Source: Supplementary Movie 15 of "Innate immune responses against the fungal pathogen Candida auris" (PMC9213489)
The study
The authors compare how host cells respond to two fungal pathogens, Candida auris (strain BJCA001) and Candida albicans (strain SC5314), in cell culture and in mice.

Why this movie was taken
It is one of a set in which live yeast are mixed with phagocytes and filmed at once. It is listed as C. auris with neutrophils isolated from mouse bone marrow, about one yeast per neutrophil; a companion movie is listed as C. albicans with the same cells. The frames carry no label for species or cell type, and their appearance leaves some doubt that the listing is right, so treat both identities as unconfirmed. Single panel, greyscale transmitted light, no fluorescent marker. One image per minute for about 1 h; the printed clock runs from 00:00 to 00:59 (hours:minutes). Scale bar 10 µm.

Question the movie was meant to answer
How do the neutrophils and the yeast interact during the first hour together, and are any yeast taken up?

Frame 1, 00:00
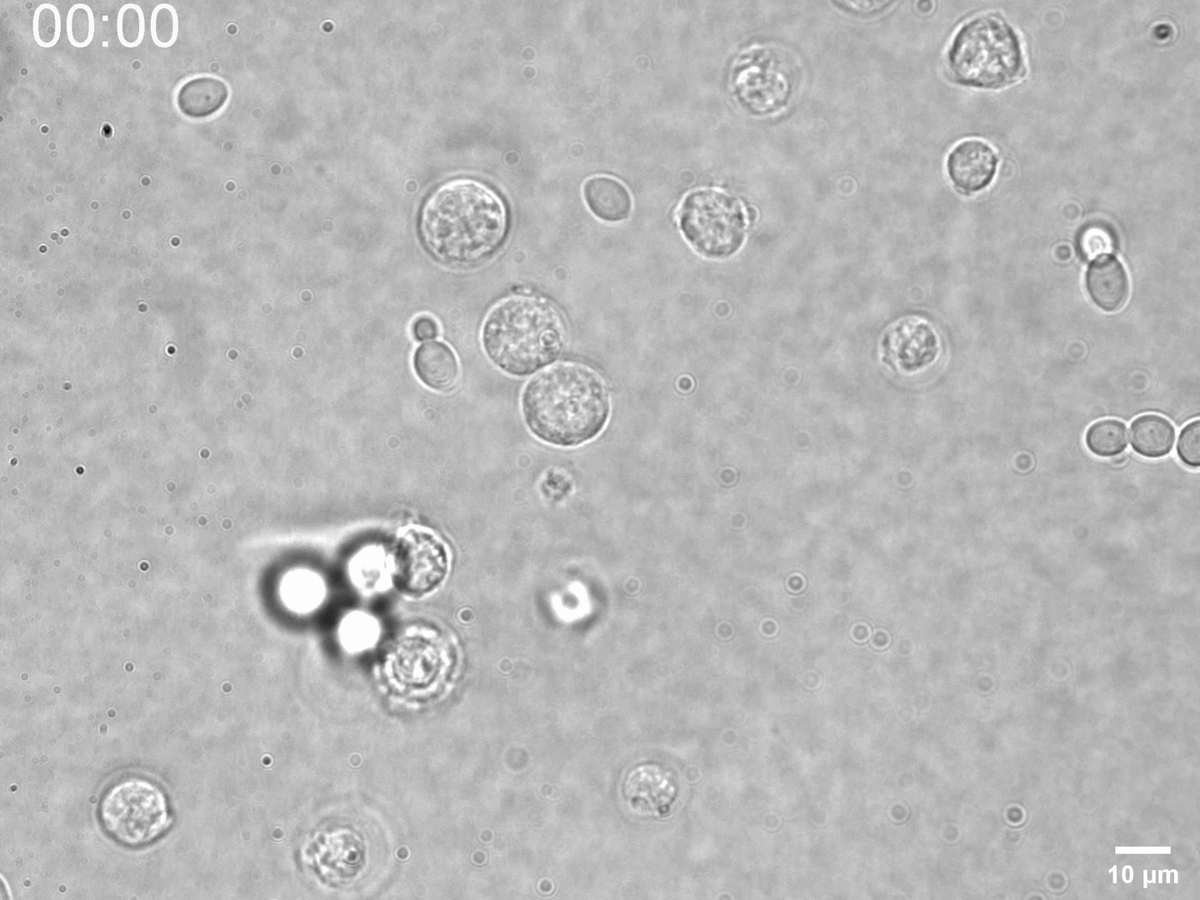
Two living populations have just been brought together: budding yeast and mammalian phagocytes. Phagocytes normally recognise fungal wall mannans and β-glucans through lectin receptors such as Dectin-1, or through complement receptors if the yeast is opsonised. Actin then drives a cup of membrane around the particle, which is sealed into a phagosome and attacked with oxidants and granule enzymes. The yeast resists by masking its glucan, clumping or simply outgrowing its hunter. The movie asks which of these steps occur within an hour.

At this moment the encounter has barely begun. The smooth, oval yeast lie mostly free; one carries a small bud and others remain joined in a pair or short chain, so at least some were dividing recently. The granular phagocytes are mostly rounded, as expected of cells not yet polarised, though a few have uneven margins or a faint skirt that may be early spreading. Two of them touch a clump of three highly refractile bodies, possibly yeast above the focal plane, but I see no clear engulfment.

By the scale bar, the largest phagocytes span about 16 µm, more macrophage-like than neutrophil-like, and the yeast reach about 9 µm, large for *C. auris*. Both identities therefore stay open.

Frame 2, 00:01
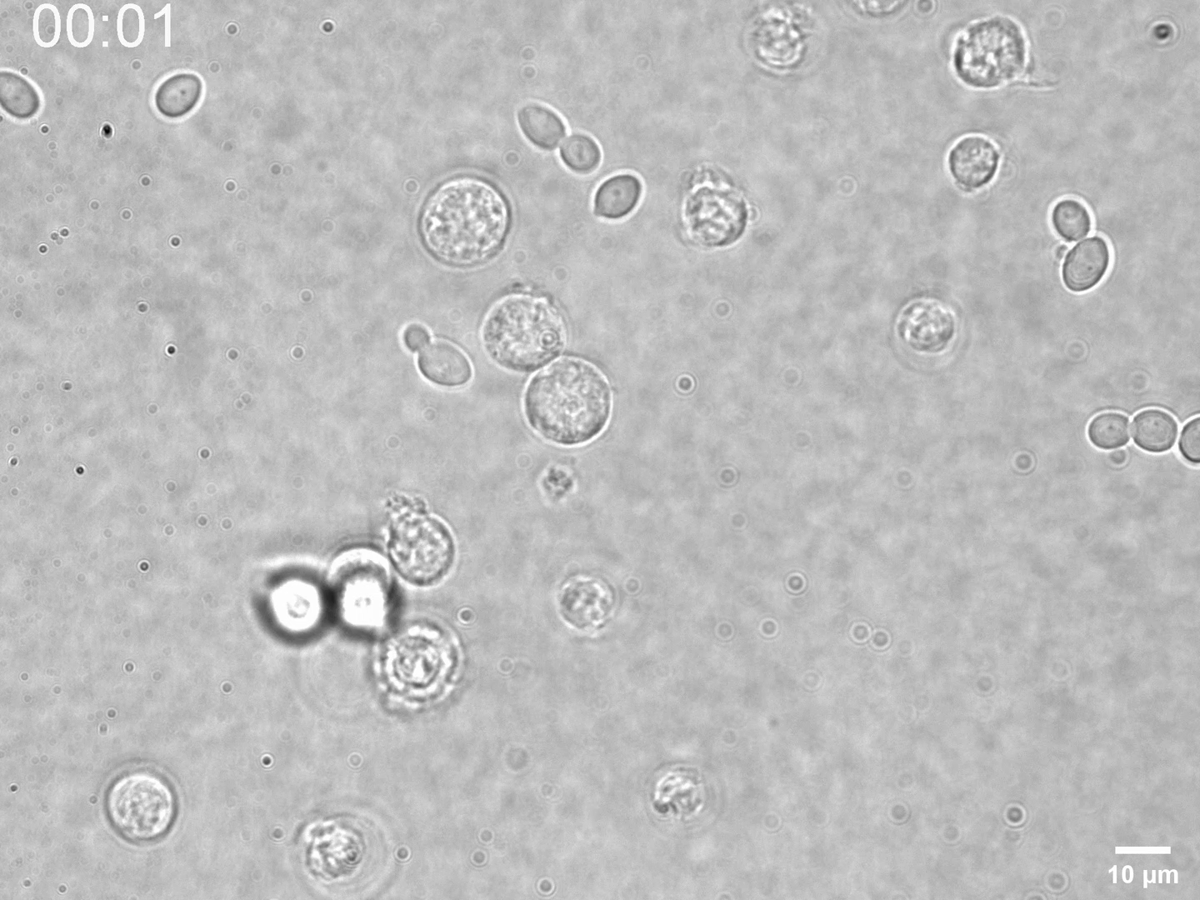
Several smaller phagocytes are becoming motile within the first minute, while the yeast are still settling. The phagocyte beside the refractile clump has pushed out a ruffled, granular protrusion on its free side, away from the clump. Another, near the free yeast, has raised a similar lobe. One has rounded off its corners and now has a thin process, probably a retraction fibre. Such fast shape change fits Arp2/3-driven actin assembly with myosin contraction, but adhesion to glass could trigger it as readily as fungal signals.

Yeast have no motility, so their turning and the new arrivals reflect sedimentation and flow. I see no uptake.

The lone refractile body has come into focus as a granular cell about 11 µm across, so the clump I called possible yeast may instead be unsettled phagocytes. The 16 µm cells stay round and quiet, suggesting a mixed host population; the smaller, active cells are closer to neutrophil size.

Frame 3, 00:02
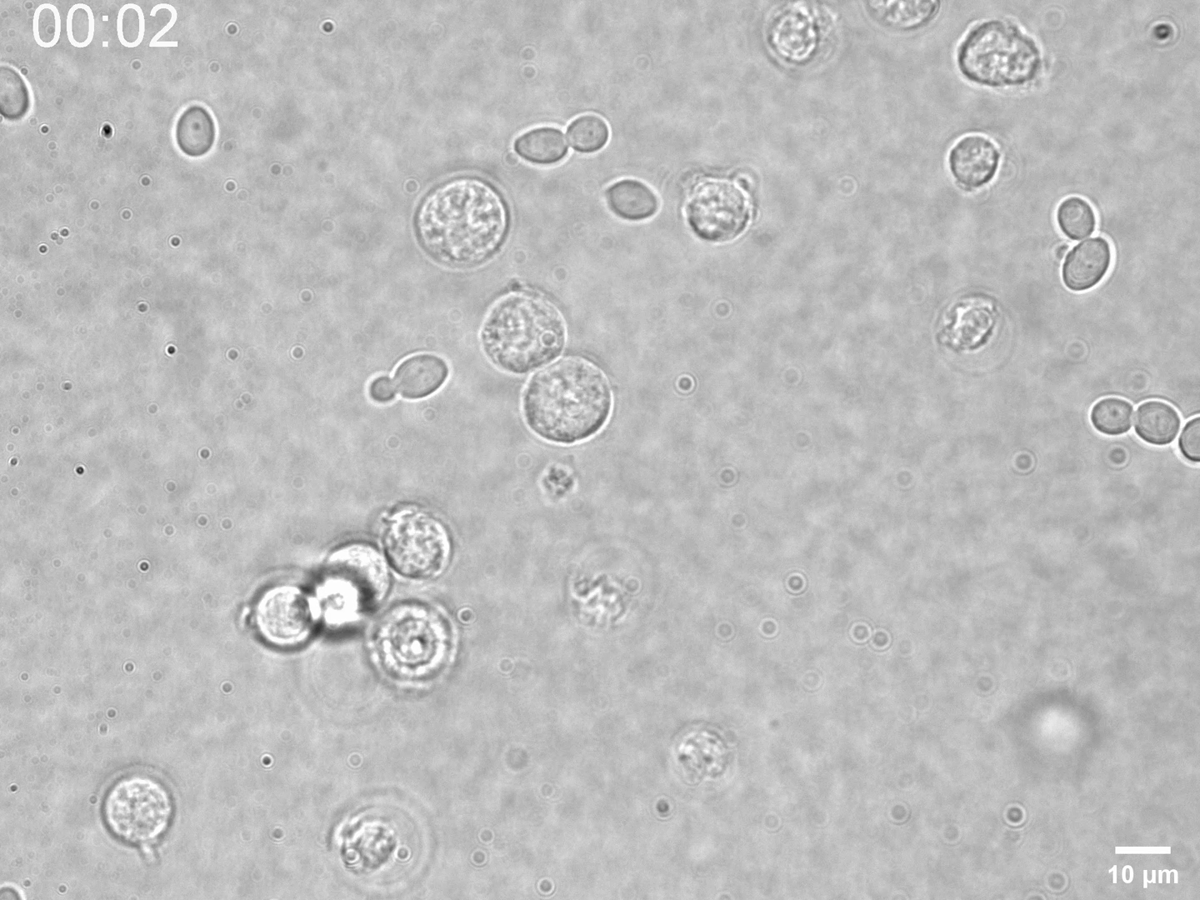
Phagocyte shape remains labile: the cell beside the refractile clump has largely drawn in its ruffled protrusion and rounded up within a minute, and the one near the free yeast has reduced its lobe to small corner bumps. Such brief protrusions fit actin bursts countered by cortical contraction, as a cell probes before it has stable front-rear polarity. The cell that trailed a thin process has lost it and broadened, while another has put out a short stalk.

Two smaller phagocytes have shifted about 8 µm in different directions. Attached crawling at neutrophil-like speed is plausible, especially for the one now elongated, but a free yeast moved about 7 µm passively, so drift is not excluded.

One body in the clump now shows a granular interior, strengthening the view that these are settling host cells. The budded yeast and the joined pair have merely swung round; the largest phagocytes remain quiet, and I see no uptake.

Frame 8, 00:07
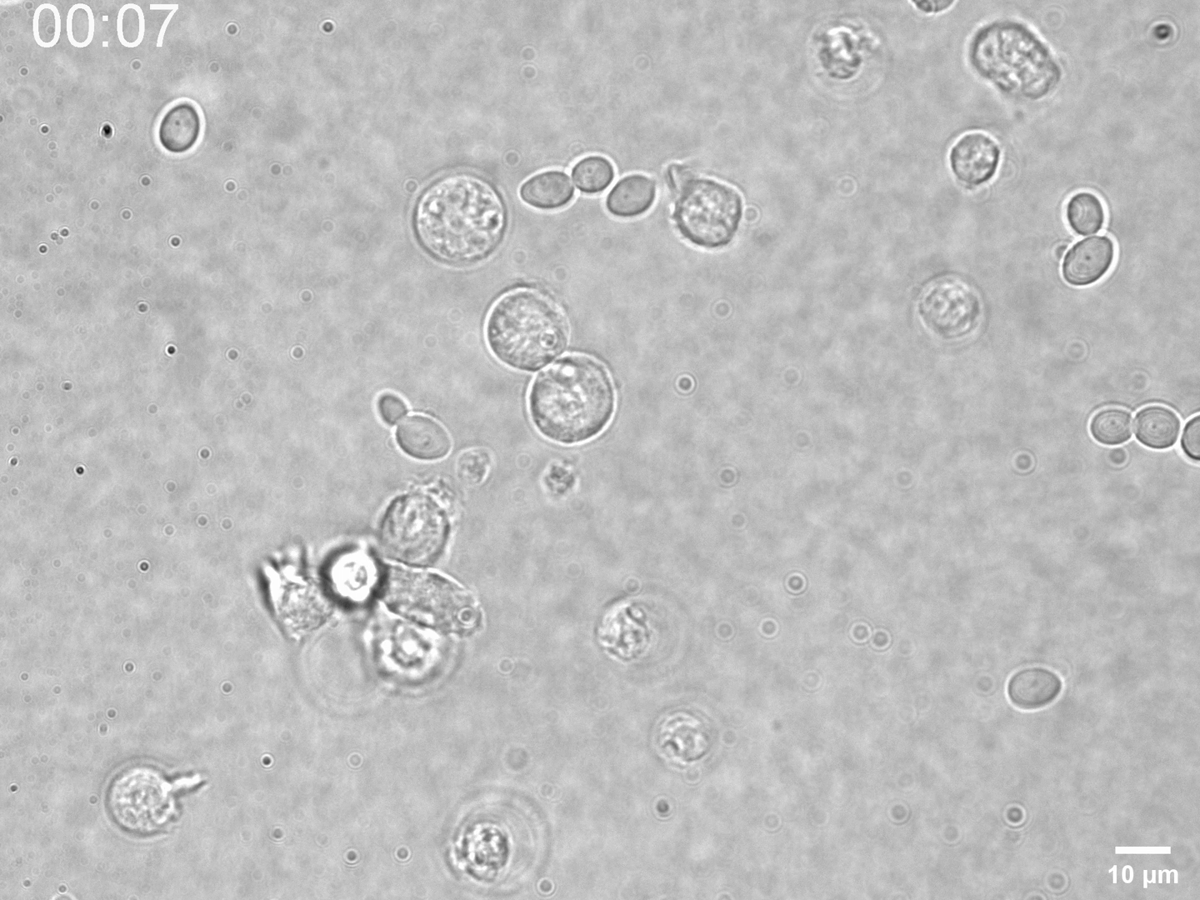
The clump now shows phagocytes attaching and spreading. After staying compact to 00:05, one former refractile body flattens and grows a pointed edge at 00:06, then deep folds by 00:07, while a neighbour spreads into a granular lobe between the two cells beside it. This settles their identity as host cells; one body remains rounded. Such an abrupt switch suggests integrin adhesion coupled to actin assembly, with no yeast visibly needed to trigger it.

Elsewhere, the stalked cell rounds up, then regrows its process from 00:05 and reorients it, so it is a labile projection rather than just a fixed trailing tether. The cell near the free yeast raises a pointed process on their side only at 00:07, possibly the start of probing.

The yeast pair and a third yeast drift end to end, probably passively. One phagocyte travels about 20 µm, but a free yeast drifts nearly as far, so crawling stays unproven. The largest phagocytes remain round, and no uptake is visible.

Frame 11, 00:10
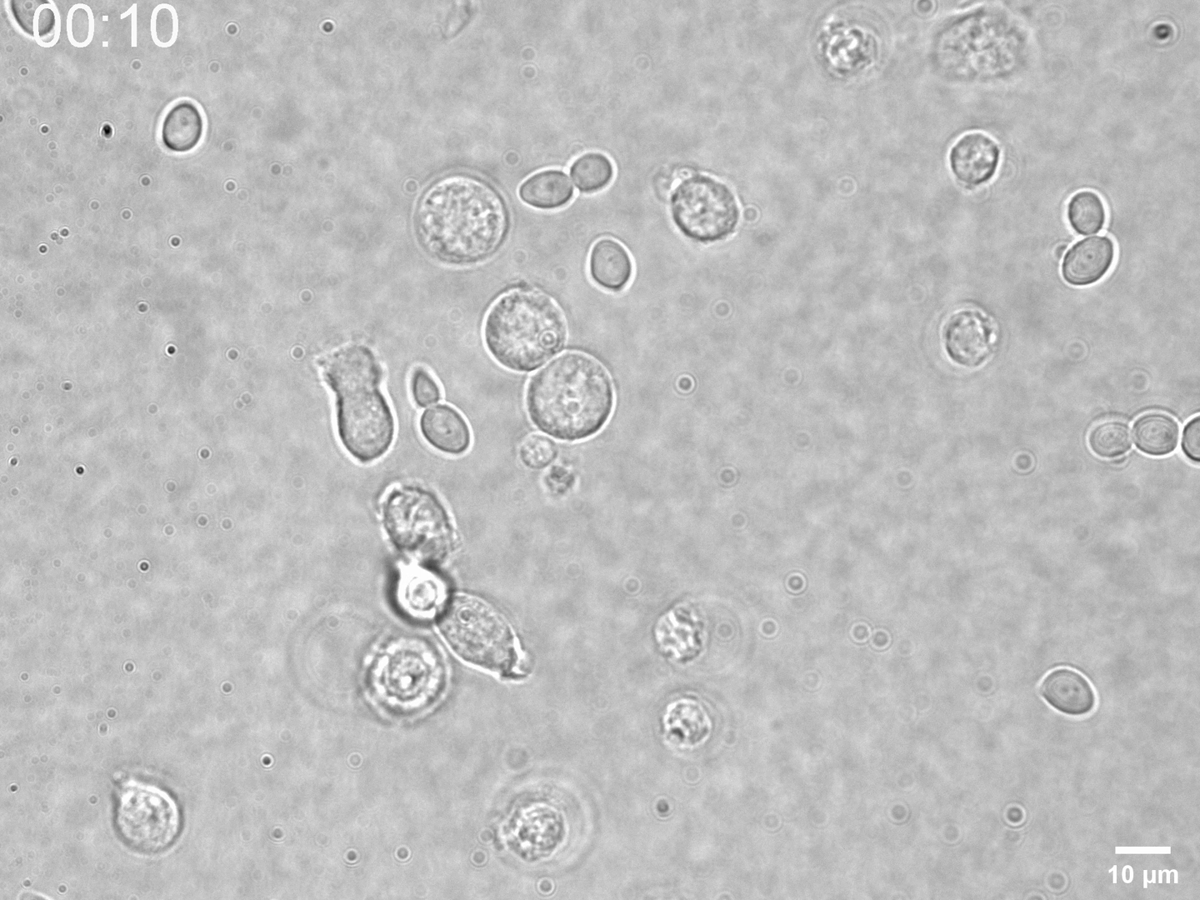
One phagocyte has switched from spreading in place to directed amoeboid crawling, the clearest active migration so far. The folded cell at the clump rounds up by 00:08, extends a point away from its neighbours by 00:09, then breaks free and advances about 20 µm in the next minute. At 00:10 it is polarised, with a ruffled front, narrow waist and smooth rear. This fits actin assembly pushing the front while myosin squeezes the rear, and the speed is neutrophil-like. Its front leads past the budded yeast rather than into it, so chemotaxis toward the yeast is unproven.

The cell on the clump's other side also rebuilds a protrusion after rounding, but stays attached. A large phagocyte at the field's upper edge flattens and loses its bright rim, so not all the large cells remain quiet.

The pointed process I called possible probing is gone by 00:08; the third yeast then drifts away from its pair. No uptake is visible.

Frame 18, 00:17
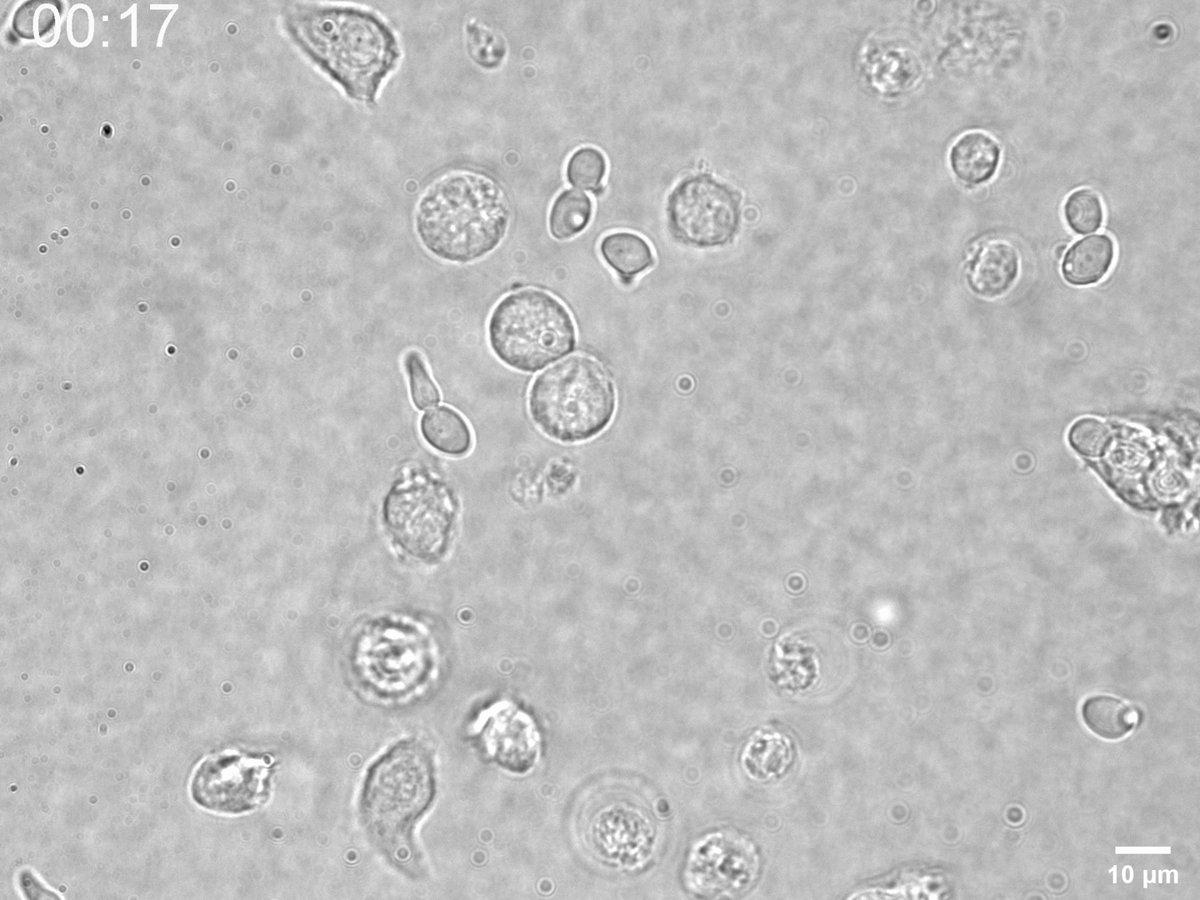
Phagocytes have moved from wandering to capture, with the first probable uptake. The crawling cell turns away from the budded yeast and, moving about 20 µm per minute, covers the isolated yeast ahead of it by 00:14. When it moves on, that yeast is gone from its spot, so the phagocyte has probably internalised it, though I see no cup closing. By 00:14 a second phagocyte has wrapped the yeast chain. Rounded outlines now lie within it while the end yeast still protrudes, suggesting partial engulfment, with actin extending membrane along a long target.

Meanwhile the yeast polarise their growth. The bud lengthens from roughly 8 to 12 µm into a narrow tube, and the yeast that left its pair grows a pointed outgrowth. These look like early germ tubes, which favours *C. albicans* over the listed *C. auris*.

The clump disperses as its last refractile cell spreads and crawls off. Its former neighbour touches the budded yeast with a thin lobe at 00:16, then withdraws, so contact alone does not ensure capture.

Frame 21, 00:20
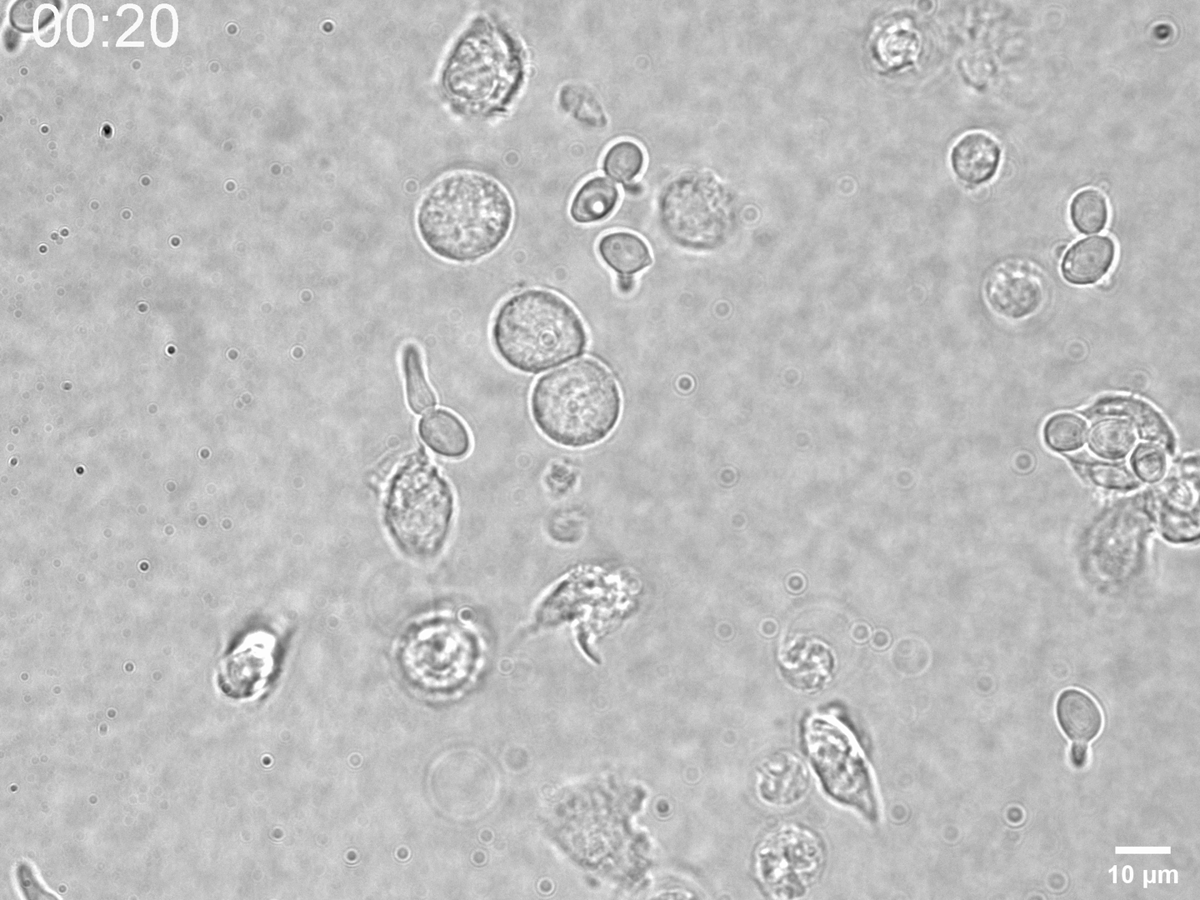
The phagocyte holding the yeast chain has spread around it instead of closing over it, so engulfment looks stalled or slow. Three yeast are now clearly outlined, two within its margins and the end one still outside, as at 00:17. A chain about 20 µm long may outstretch the membrane and actin one cell can commit. From 00:18, one or two more phagocytes settle against it; recruitment by signals such as LTB4, known from neutrophil swarming, is possible, but chance arrival is not excluded.

The cell that had withdrawn from the budded yeast touches it again at 00:20 with a narrow process, without wrapping it. Others still crawl at roughly 20 µm per minute, alternately flattening and ruffling, and pass without capturing any yeast.

Meanwhile the yeast keep growing: the long bud reaches about 13 µm, and the pointed outgrowth becomes a narrow stub. The isolated yeast at lower right shows a similar projection as it turns, so its apparent lengthening is partly orientation. Several yeast polarising together strengthens the germ-tube reading, though not species identity.

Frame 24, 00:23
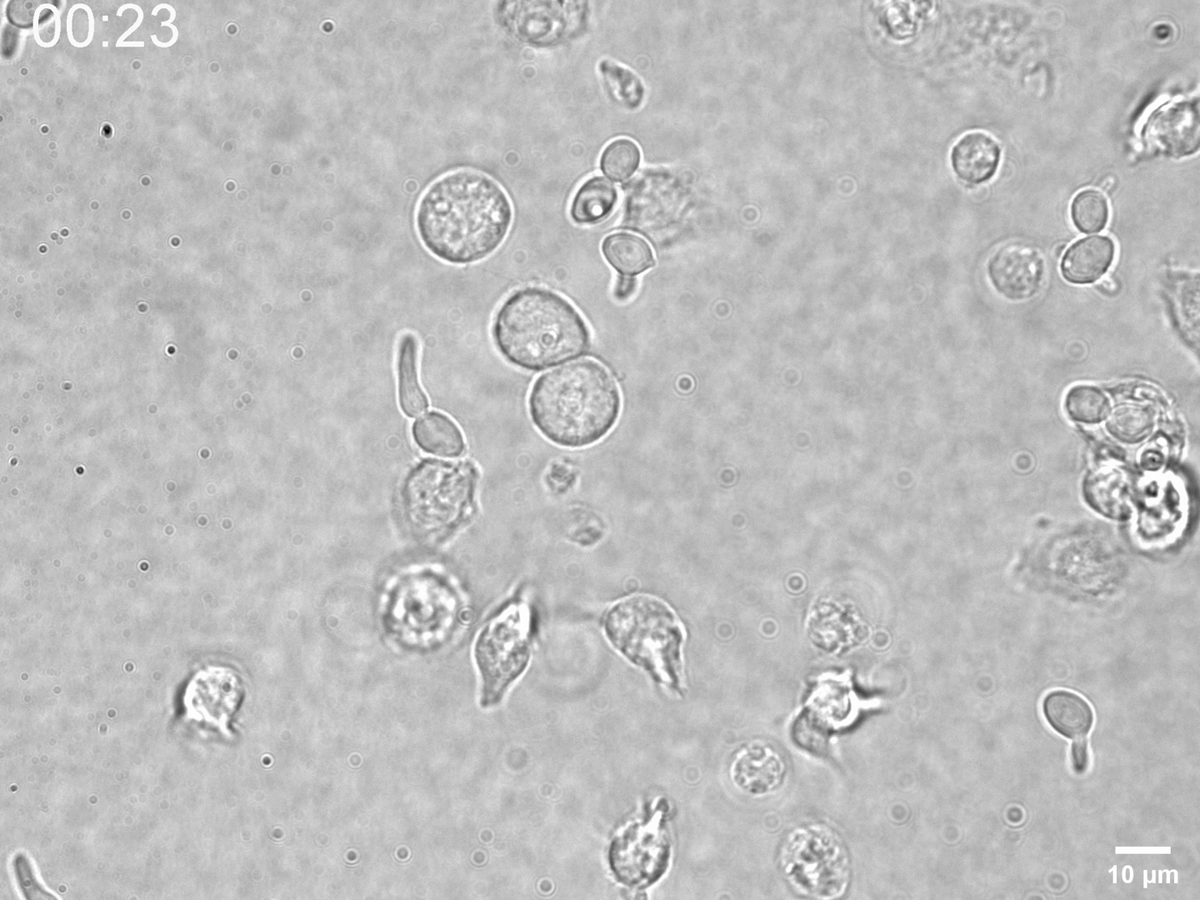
The yeast keep elongating while the phagocytes make contacts that do not become uptake. The long tube grows from about 13 to 15 µm although a phagocyte has its mother yeast in its grip: the narrow process of 00:20 has become a broad, flat contact by 00:23, with no membrane visible around the yeast. Adhesion without a closing cup suggests receptor engagement too weak to drive engulfment, or a target already too long.

Polarised growth is now widespread. The stubs on two other yeast lengthen to roughly 5 µm, and both members of the right-hand pair show small new projections. Narrow, nearly parallel-sided tubes strengthen the germ-tube reading.

A large phagocyte beside the upper yeast pair spreads into contact with it from 00:21, a second encounter without visible capture. At the chain, the end yeast still protrudes, so engulfment remains incomplete. Two rounded phagocytes press against the group, but another flattens and shifts away, so sustained recruitment is not established.

